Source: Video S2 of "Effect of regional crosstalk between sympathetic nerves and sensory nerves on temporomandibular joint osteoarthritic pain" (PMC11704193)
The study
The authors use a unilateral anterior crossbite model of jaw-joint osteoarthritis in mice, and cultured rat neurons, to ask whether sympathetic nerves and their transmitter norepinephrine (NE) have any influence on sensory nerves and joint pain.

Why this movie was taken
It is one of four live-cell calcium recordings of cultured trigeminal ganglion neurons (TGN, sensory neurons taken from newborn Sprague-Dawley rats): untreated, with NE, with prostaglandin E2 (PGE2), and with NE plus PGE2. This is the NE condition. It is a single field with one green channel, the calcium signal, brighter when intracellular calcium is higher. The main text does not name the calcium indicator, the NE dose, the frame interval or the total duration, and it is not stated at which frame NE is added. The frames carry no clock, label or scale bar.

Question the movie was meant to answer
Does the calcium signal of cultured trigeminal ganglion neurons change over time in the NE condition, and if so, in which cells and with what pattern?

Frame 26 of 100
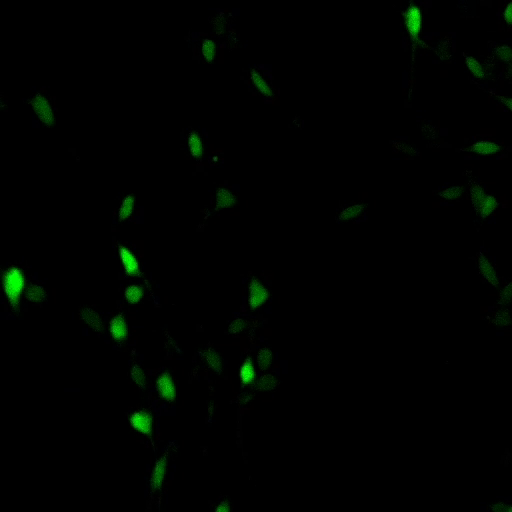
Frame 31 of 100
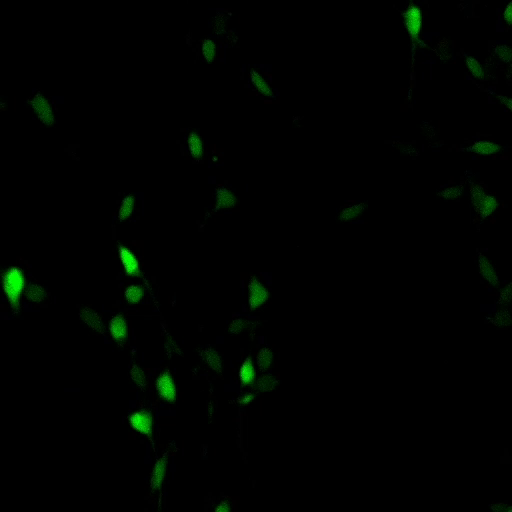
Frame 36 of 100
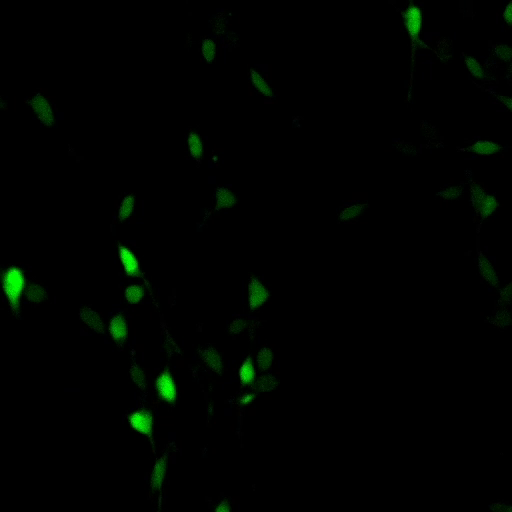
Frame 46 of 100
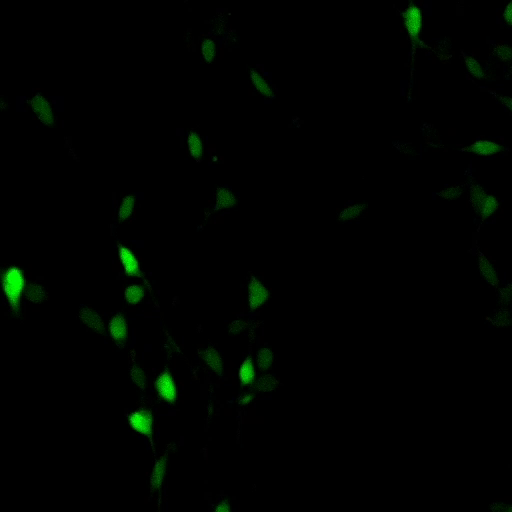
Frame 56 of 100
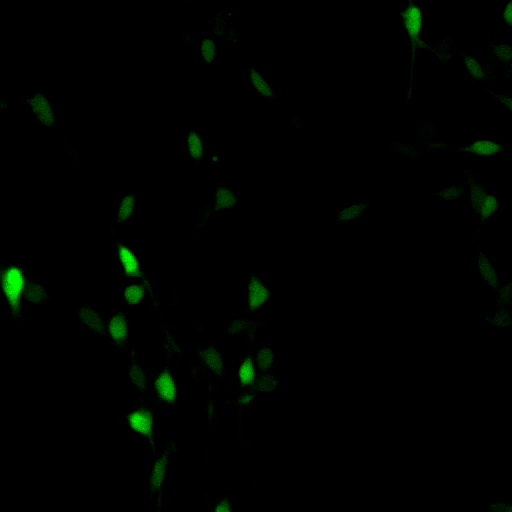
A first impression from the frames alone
One small cell raises calcium nearly sevenfold within a few images, then recovers in stages over about 60 frames. Seen: this cell is barely detectable before frame 26, becomes a bright narrow spindle by frame 36, loses about 40% by 46, sits on a plateau near three times its start from about 56 to 66, wavers, and ends near 1.5 times its start. The diamond-shaped cell and the faint cells beside it do not follow, so focus and bleaching are poor explanations. Known: a fast rise with a slow or plateaued recovery can come from store release followed by store-operated entry, or from slow mitochondrial calcium unloading. Inference: this is by far the largest relative response in the field. Because the cell is small, it may be glia or a small-diameter nociceptor, and so a rare strongly adrenergic cell type.

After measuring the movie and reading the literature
One small cell lights up, then fades
In one movie of nerve-ganglion cells given norepinephrine, 1 of 46 outlined objects, a small and almost dark spindle, brightened about seven- to nine-fold over three images and then faded; the movie cannot show what cell it is, whether norepinephrine itself caused the rise, or whether the fading has stages.

The tests that would give this event a cause cannot be run: there is no vehicle addition, blocker, cell marker, reference dye or second norepinephrine field. One test I could run, sharpness, came out partly against a pure calcium reading. What follows concerns 1 object of 46.

Seen: a small spindle below the diamond cell sits at 9-12 grey levels for five images, then reads 19, 70 and 90, and falls through 71, 53 and 43 to 18. A looser outline gives 6.8-fold, near 3-fold at frames 56-66 and 1.5-fold at the end, as first reported. Noise is about one grey level. The file holds only 20 distinct images, each shown five times.

Could it be focus? At image 5, 25 of 28 interior cells shrink and 40 of 46 objects brighten, probably when fluid was added; dim objects gain up to four-fold. The spindle is unchanged in brightness then, but it does narrow, from 70 to 49 pixels at half-maximum, as it brightens. With light conserved this would raise its peak about 1.4-fold; the peak rises 8.5-fold and summed light 6.6-fold. It then fades from 145 to 33 at constant width, so the fading is not defocus. The neighbouring diamond dims meanwhile. I put calcium as the main cause at 0.83 and focus at 0.12.

Weaker parts: 'nearly sevenfold' depends on a clipped black level; an offset of 10 turns 8.8-fold into 5.2-fold, and the absolute gain (91) is near that of ordinary neighbours (67, 62, 44). 'Stages' are not established, because one exponential fits as well as two, so store-operated entry has no support from this curve. Identity is untested: small size fits satellite glia (PMC3699553), but also a small neuron or a varicosity.

Other movies: rise then decay in 27 of 44 objects with PGE2 and 87 of 109 with NE+PGE2. In the untreated movie 1 of 24 does so, a passing streak; three more pass a looser threshold but are cut by the frame edge. Norepinephrine cannot be separated from the disturbance of adding it; the dose was 500 uM.

Fig. 12 shows this field, with the spindle unmarked in '20S', about 20% of cells activated and no traces. By eye '40S' resembles movie image 5, before the rise; this is untested.

The nearest known result is the norepinephrine peak-and-plateau in olfactory-bulb astrocytes (PMC8021869). What remains new is one unidentified cell's trace, which does not support a rare adrenergic cell type.

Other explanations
1. Movement into focus as the main cause (about 0.12, raised after). For: field-wide disturbance one image earlier (25 of 28 cells shrink), persistent narrowing of the target, small shift, other dim objects gaining up to 4.0x at image 5. Against: target unchanged at image 5, rise 6.6-8.5x against about 1.4x expected from narrowing with conserved light (a confocal section could add more), and decay at constant width.
2. Bleed-through or bleaching (about 0.01). Against: the adjacent diamond falls 203, 180, 175 at images 6-8 and the right faint cell stays 23-25; 13 non-responders only drift to a median of 0.74.
3. Spontaneous transient (about 0.15) or mechanical effect of adding fluid (about 0.25). For: no vehicle control. Against spontaneous: other objects peak at the same images.
4. Varicosity or process of a neighbouring neuron (about 0.15). For: small, tails at both ends, and thin segments at (346,171) and (409,210) also rise about 2-4x. Against: compact spindle.
5. Rare strongly adrenergic cell type (about 0.07). For: largest relative rise, 1 of 46. Against: ratio inflated by the near-zero clipped baseline, ordinary absolute gain, n = 1, no marker.

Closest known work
Nearest: PMC8021869 (opened passages). NE in mouse olfactory-bulb astrocytes gives a fast peak, partial fall and plateau through alpha1/alpha2 receptors, stores and store-operated entry. Same transmitter and a similar curve; differs in tissue, many identified cells, and pharmacology.
PMC11704193 (source, opened passages): same field, pooled activation only.
PMC11720743 (opened passages): NE calcium rises in VTA astrocytes, mainly alpha1.
PMC3699553 (opened passages): neurons and <10 um satellite glia both give calcium rises in mixed dorsal root ganglion cultures, to glutamate rather than NE.
PMC8946888 (opened passages): cultured satellite glia become spindle-shaped; no NE calcium in the passages read.
PMC10525138 (opened passages): newborn-rat trigeminal cultures, beta2 receptors and cAMP; no NE calcium in the passages read.
PMC9932514 (opened): trigeminal satellite-glia transcriptome, no match for adrenergic terms.
What is left as new: only a single-cell trace of one unidentified object. Nine searches of openly licensed titles and abstracts found no NE-evoked calcium transient in an identified trigeminal satellite glial cell; that is a limited search.

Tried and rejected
Frame-by-frame kinetics: only 20 distinct images. 'The target does not sharpen' (my first reading): withdrawn, since Gaussian fits show about 30% narrowing. Focus as the main cause: not excluded, but the rise is too large and the decay has constant width. Bleed-through and bleaching: rejected. Plateau as a separate stage: not distinguishable from one exponential. Largest ratio as a sign of a special cell: weakened by the clipped black level. 'Most cells in the prostaglandin movies brighten as much': too wide; the counts are 19 of 44 (PGE2) and 86 of 109 (NE+PGE2) above 6-fold. A 300x riser in the untreated movie: a blurred streak.

